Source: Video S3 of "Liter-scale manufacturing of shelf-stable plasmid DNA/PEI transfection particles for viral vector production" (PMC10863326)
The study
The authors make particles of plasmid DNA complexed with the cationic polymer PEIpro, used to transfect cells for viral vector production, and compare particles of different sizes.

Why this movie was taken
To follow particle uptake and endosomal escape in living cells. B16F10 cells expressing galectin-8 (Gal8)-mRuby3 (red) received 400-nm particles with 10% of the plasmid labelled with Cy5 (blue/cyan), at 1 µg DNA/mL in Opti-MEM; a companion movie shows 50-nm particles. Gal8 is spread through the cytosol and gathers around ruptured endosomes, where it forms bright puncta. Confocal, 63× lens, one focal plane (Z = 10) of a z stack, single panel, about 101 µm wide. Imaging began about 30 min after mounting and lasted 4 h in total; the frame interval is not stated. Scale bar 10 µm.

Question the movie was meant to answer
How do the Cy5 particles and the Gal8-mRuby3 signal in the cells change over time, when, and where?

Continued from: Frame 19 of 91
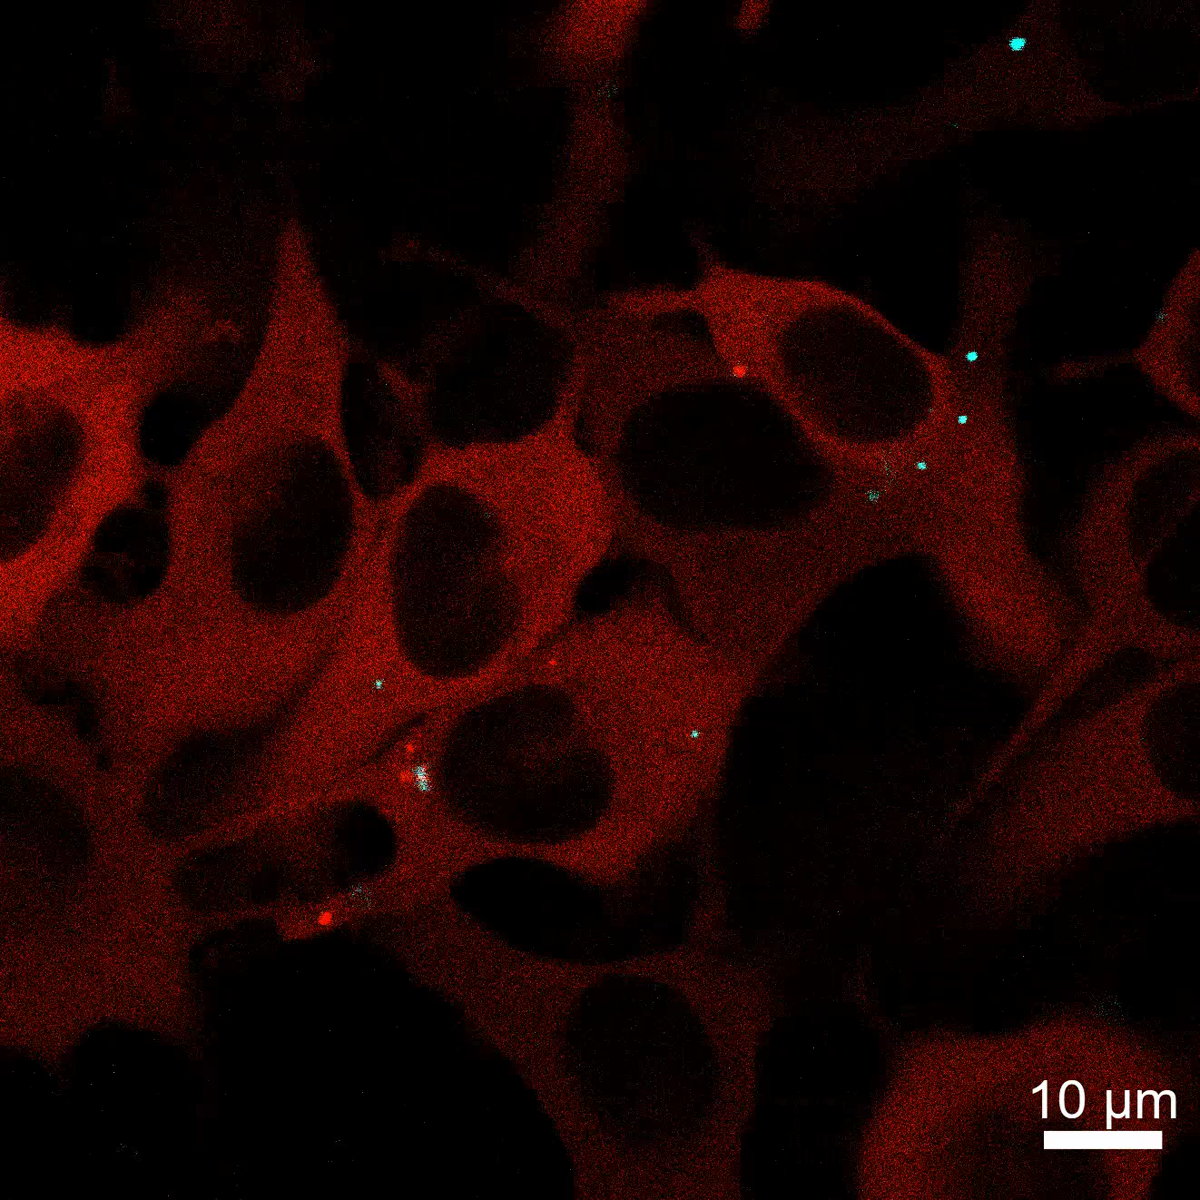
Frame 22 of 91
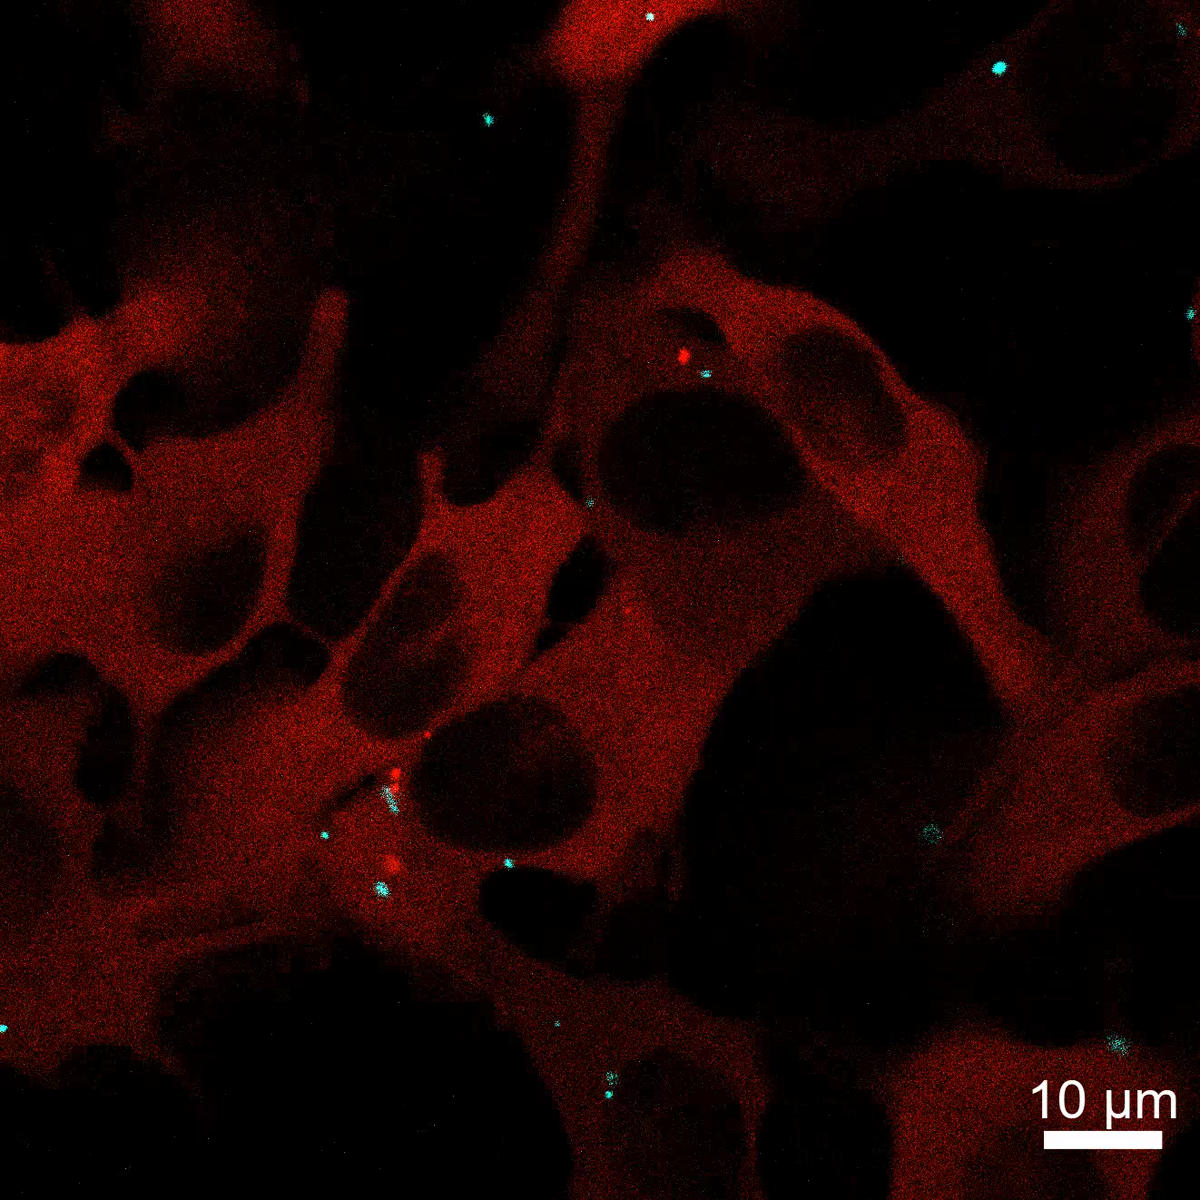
The torn endosomes persist as Gal8-positive remnants, and their cargo stays mostly compact. At the second rupture, Gal8 and Cy5 move several micrometres closer to the lower cell's nucleus. Cy5 is diffuse, then lost, and finally bright and compact again about 2 µm from Gal8, if it is the same particle. That corrects my earlier reading: its fading was probably drift out of plane rather than loosening. The separation still fits cargo leaving the damaged membrane, although both could occupy parts of one swollen compartment.

At the first rupture, Gal8 foci string out along the nuclear rim and then regroup in this plane, while the Cy5 cluster stays elongated beside them and outside the nucleus.

The Gal8 spot near the upper nucleus persists and brightens, supporting a third rupture; a small Cy5 particle now beside it may be the cargo. New particles near the lower cell's nucleus and a bottom cell's nucleus lack Gal8, so any inside are probably still enclosed. Meanwhile, gaps widen between the motile cells.

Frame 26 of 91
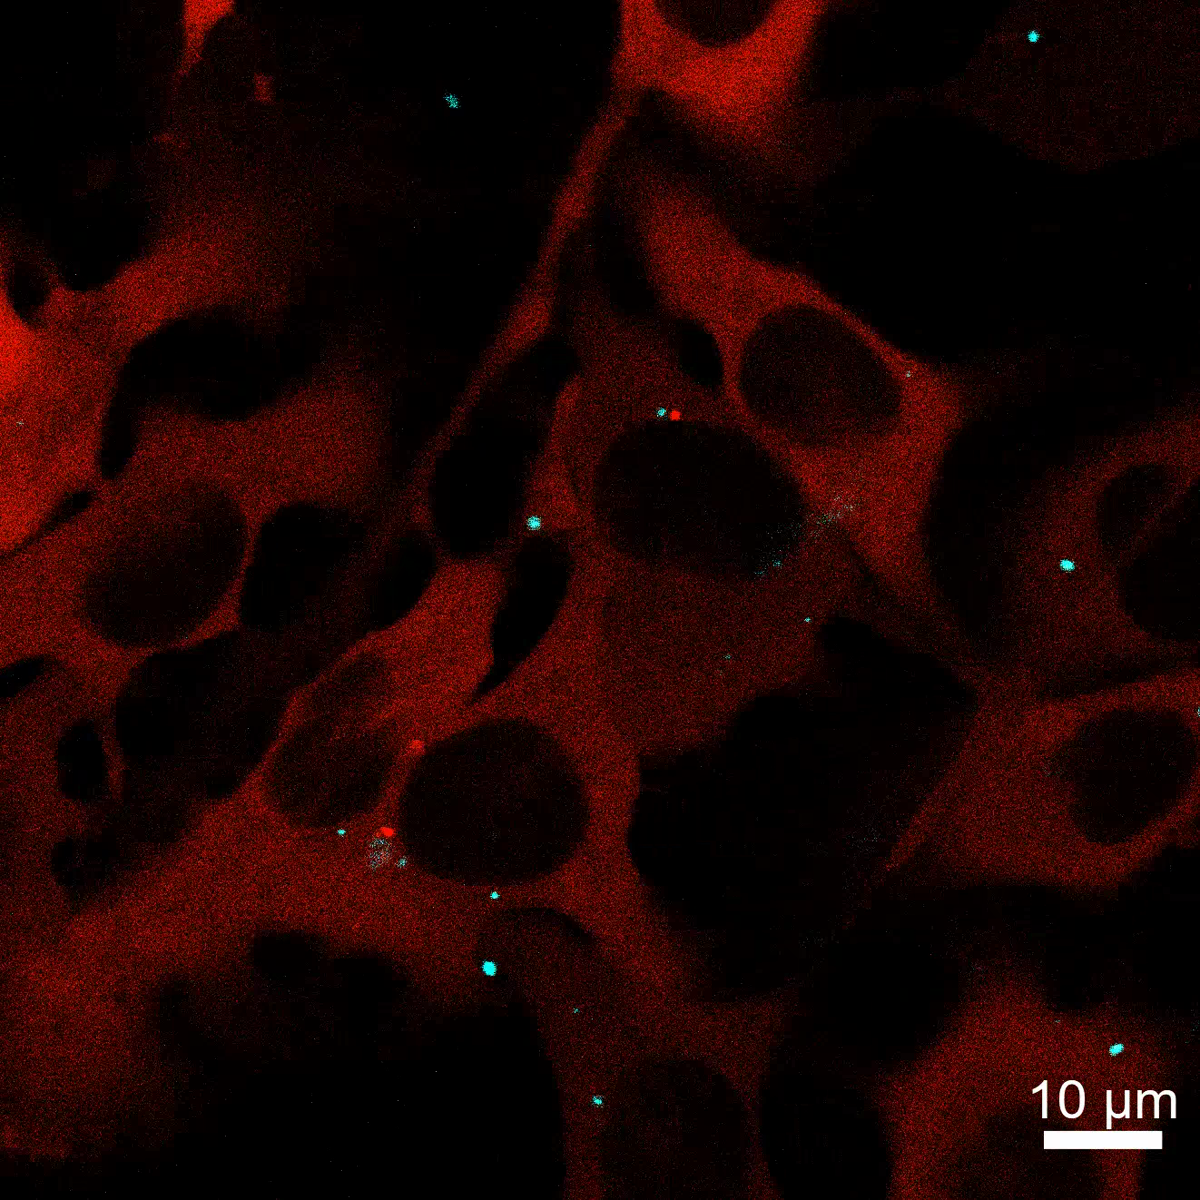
A fourth endosome has probably ruptured, this time in a dim cell near the top of the field. Its bright particle lacks Gal8 in frame 22, may gain a trace in frame 23, then has a distinct focus about 2 µm away that overlaps it in frame 25. Gal8 is absent in frame 26, which could mean drift out of plane rather than repair or removal.

At the third rupture, Gal8 and the small Cy5 particle travel together to the upper cell's nuclear rim, staying within 1–3 µm. This strengthens the case that the particle is its cargo, still tethered or in one damaged compartment.

In the lower cell, the first Cy5 cluster broadens into a granular patch over frames 25–26 with Gal8 at its edge. Loosening is plausible, but defocus remains possible. The second rupture's foci have converged on this site and can no longer be distinguished confidently.

Diffuse Cy5 also spreads beside the upper nucleus without clear Gal8. At other depths the projection shows a long curved Cy5 string arching over these two cells at this place, so the haze is probably its out-of-focus edge, not freed plasmid.

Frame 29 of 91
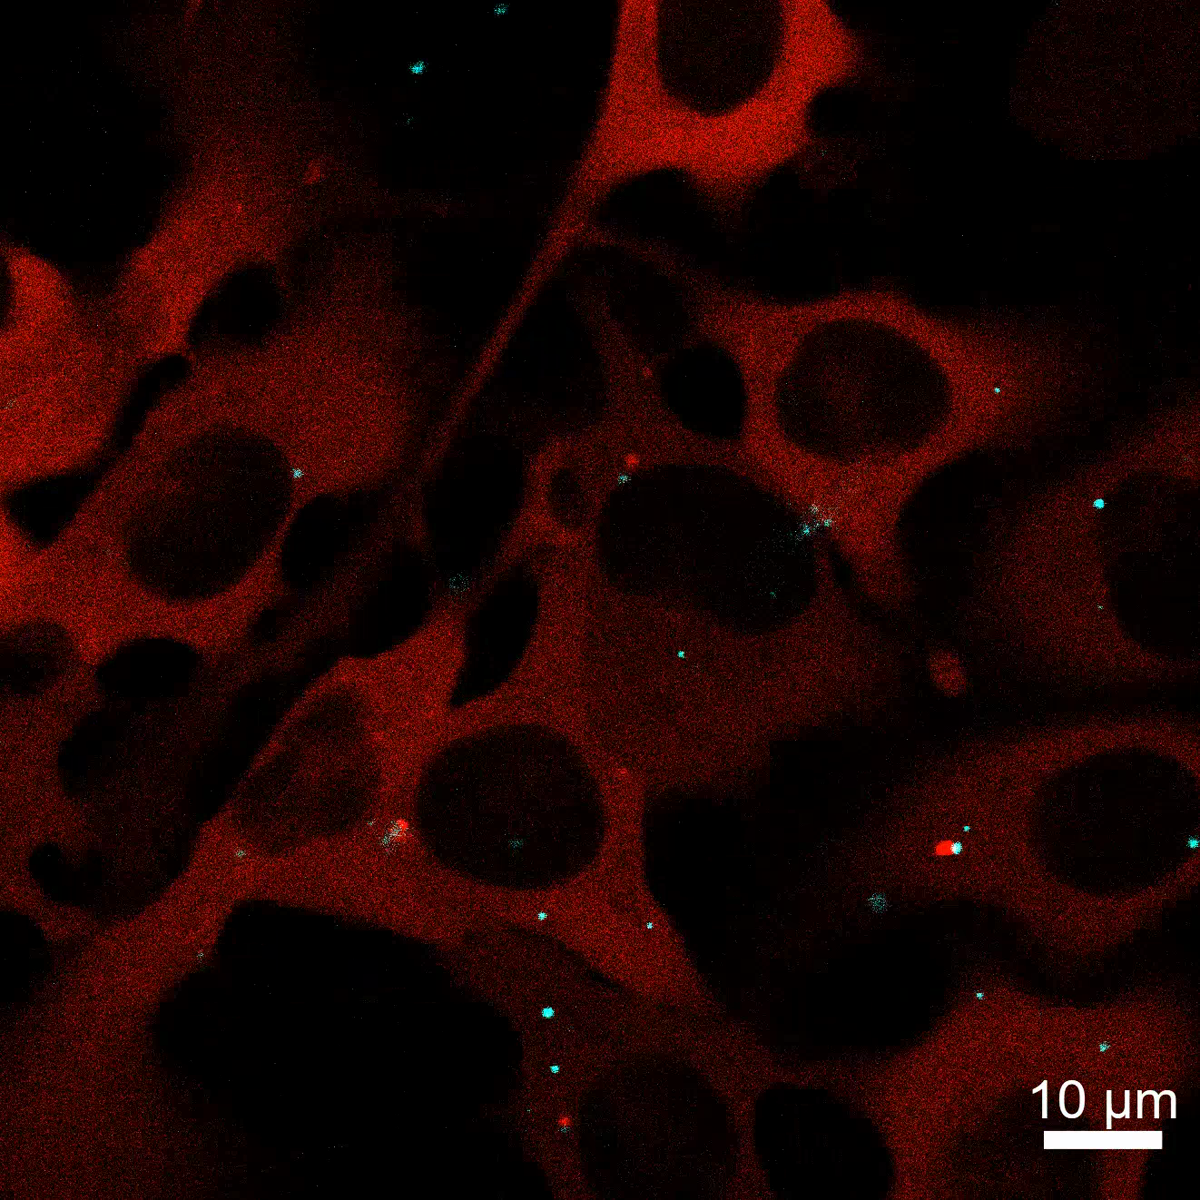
At least one more endosome is torn, in a cell that had shown no rupture before. In the cell at the lower right, an elongated Gal8 patch enters view beside a bright Cy5 particle in frame 27, then becomes more compact and stays against the particle through frame 29. Neither was in this plane in frame 26, so the rupture may be older than its appearance. The stretched shape could be a deformed or tubular endosome, or several merging.

A bottom cell now shows a Gal8 focus with faint Cy5 beside its nucleus, a possible further rupture.

At the third rupture, Gal8 persists while Cy5 disappears for two frames and returns within 2 µm, supporting drift in depth over dispersal. The first cluster is also narrower again, so its broadening was probably largely defocus.

Diffuse Cy5 beside the upper nucleus resolves into Gal8-negative grains, the edge of the large string. In the projection that string has parted in two by frame 29 as the cells beneath it separate. A faint Cy5 spot over the lower cell's nucleus lasts three frames; a bright, compact particle sits exactly there at another depth, so this is probably its blur rather than plasmid in the nucleus.

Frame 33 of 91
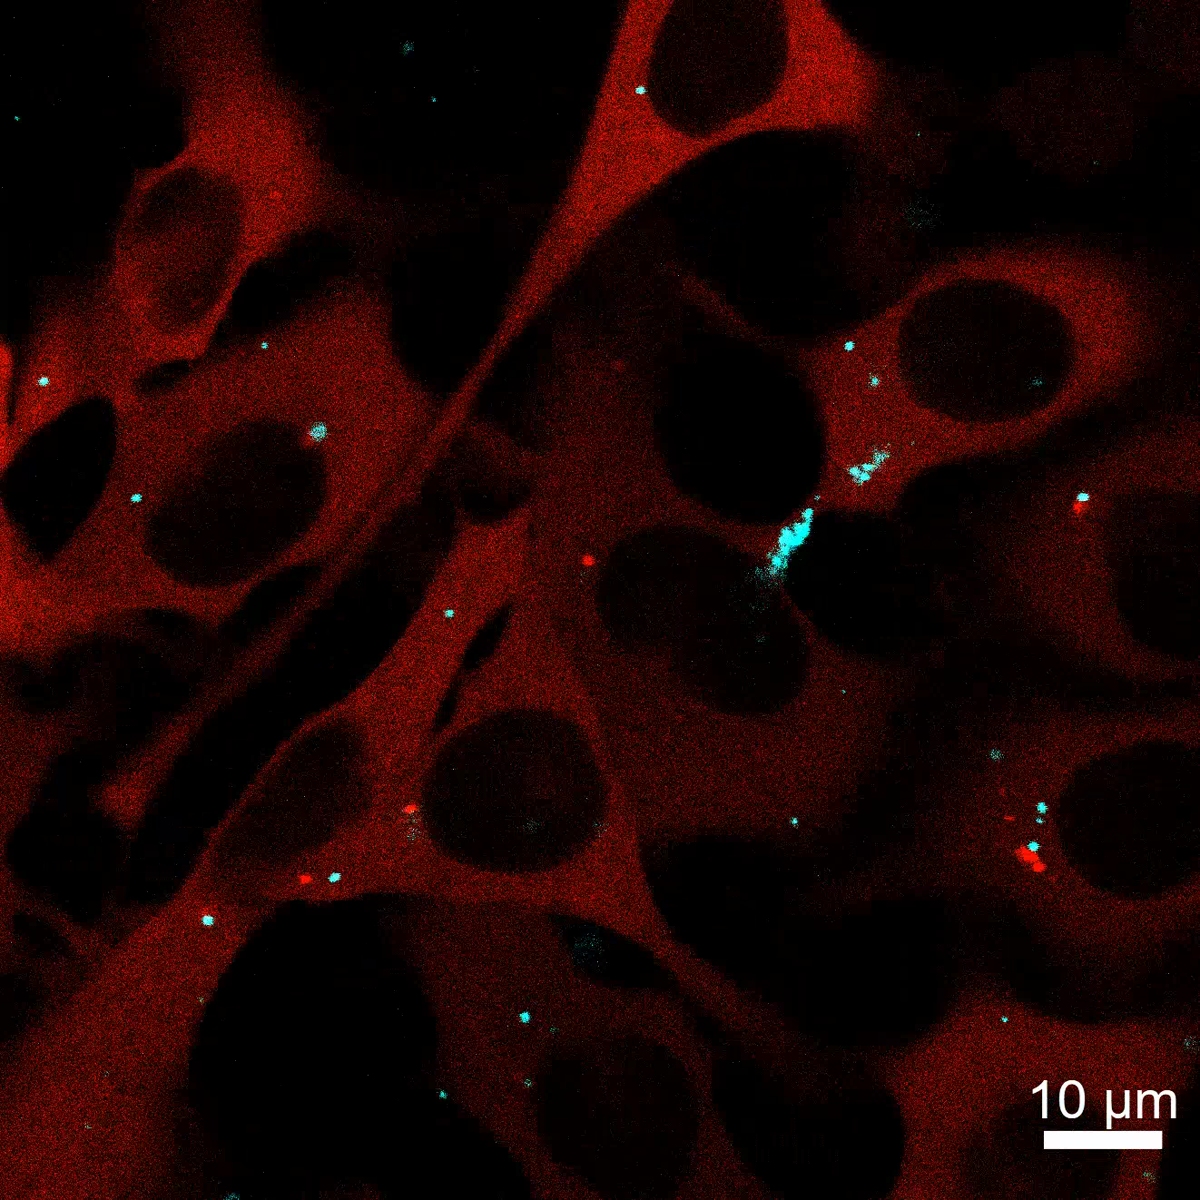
Another endosome has torn, in the cell at the right edge, whose particle sat beside the nucleus without Gal8 through frame 30. Gal8 lies against it in frame 31, overlaps it in frame 32 and remains adjacent in frame 33, so cytosolic lectin reached exposed glycans within about one frame interval. In the lower-right cell, the earlier damage now comprises several clustered Gal8 foci nearer the nucleus, suggesting fragmentation or further tears.

The largest Cy5 mass stays Gal8-negative. It brightens into a string along the narrowing cytoplasmic bridge between the upper cell and its neighbour, whose nucleus moves about 10 µm away. The projection shows that this mass had lain out of plane at their contact for many frames, so it has moved into focus rather than newly formed; an equally large piece rides on the departing neighbour, out of plane.

The third rupture's Cy5 overlaps Gal8, then disappears, probably by depth drift. In the lower cell, a separate Gal8–Cy5 pair could be the second rupture reappearing or a new one. The bottom cell's possible rupture is not seen clearly again.

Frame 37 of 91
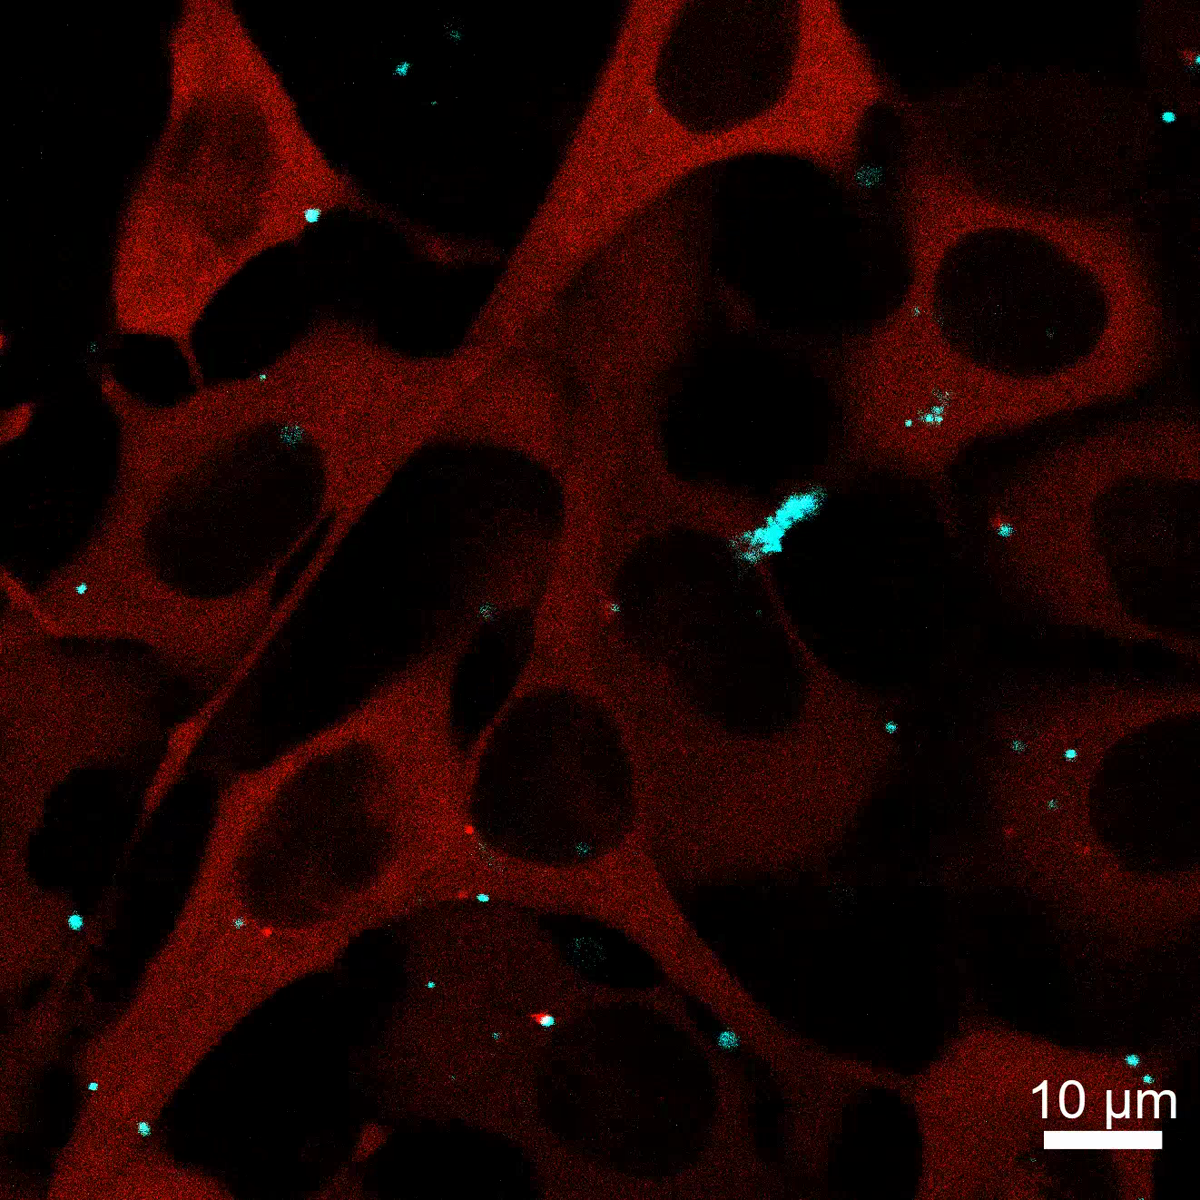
Rupture reaches two more cells. The bottom cell's particle lies beside its nucleus without Gal8 through frame 35, then gains an adjoining Gal8 patch in frame 36 that persists in frame 37. In the left cell, the rim-side particle shows at most a trace of Gal8 in frame 33, then clearly carries it in frames 34–35, so its endosome tore. Gal8 leaves view in frame 36 while Cy5 broadens at the nuclear edge. Defocus explains this as well as loosening, and it does not show nuclear entry.

Damage also evolves. The lower-right cell's clustered Gal8 foci separate and become faint specks, consistent with fragmentation or removal of damaged membrane, though depth drift remains possible. At the third rupture, Cy5 returns on Gal8 in frame 36, supporting cargo retention.

The large Gal8-negative aggregate is being divided as cells part: a smaller Cy5 cluster travels about 7 µm with the departing neighbour, so it is probably attached to or inside that cell, while the main mass stays behind.

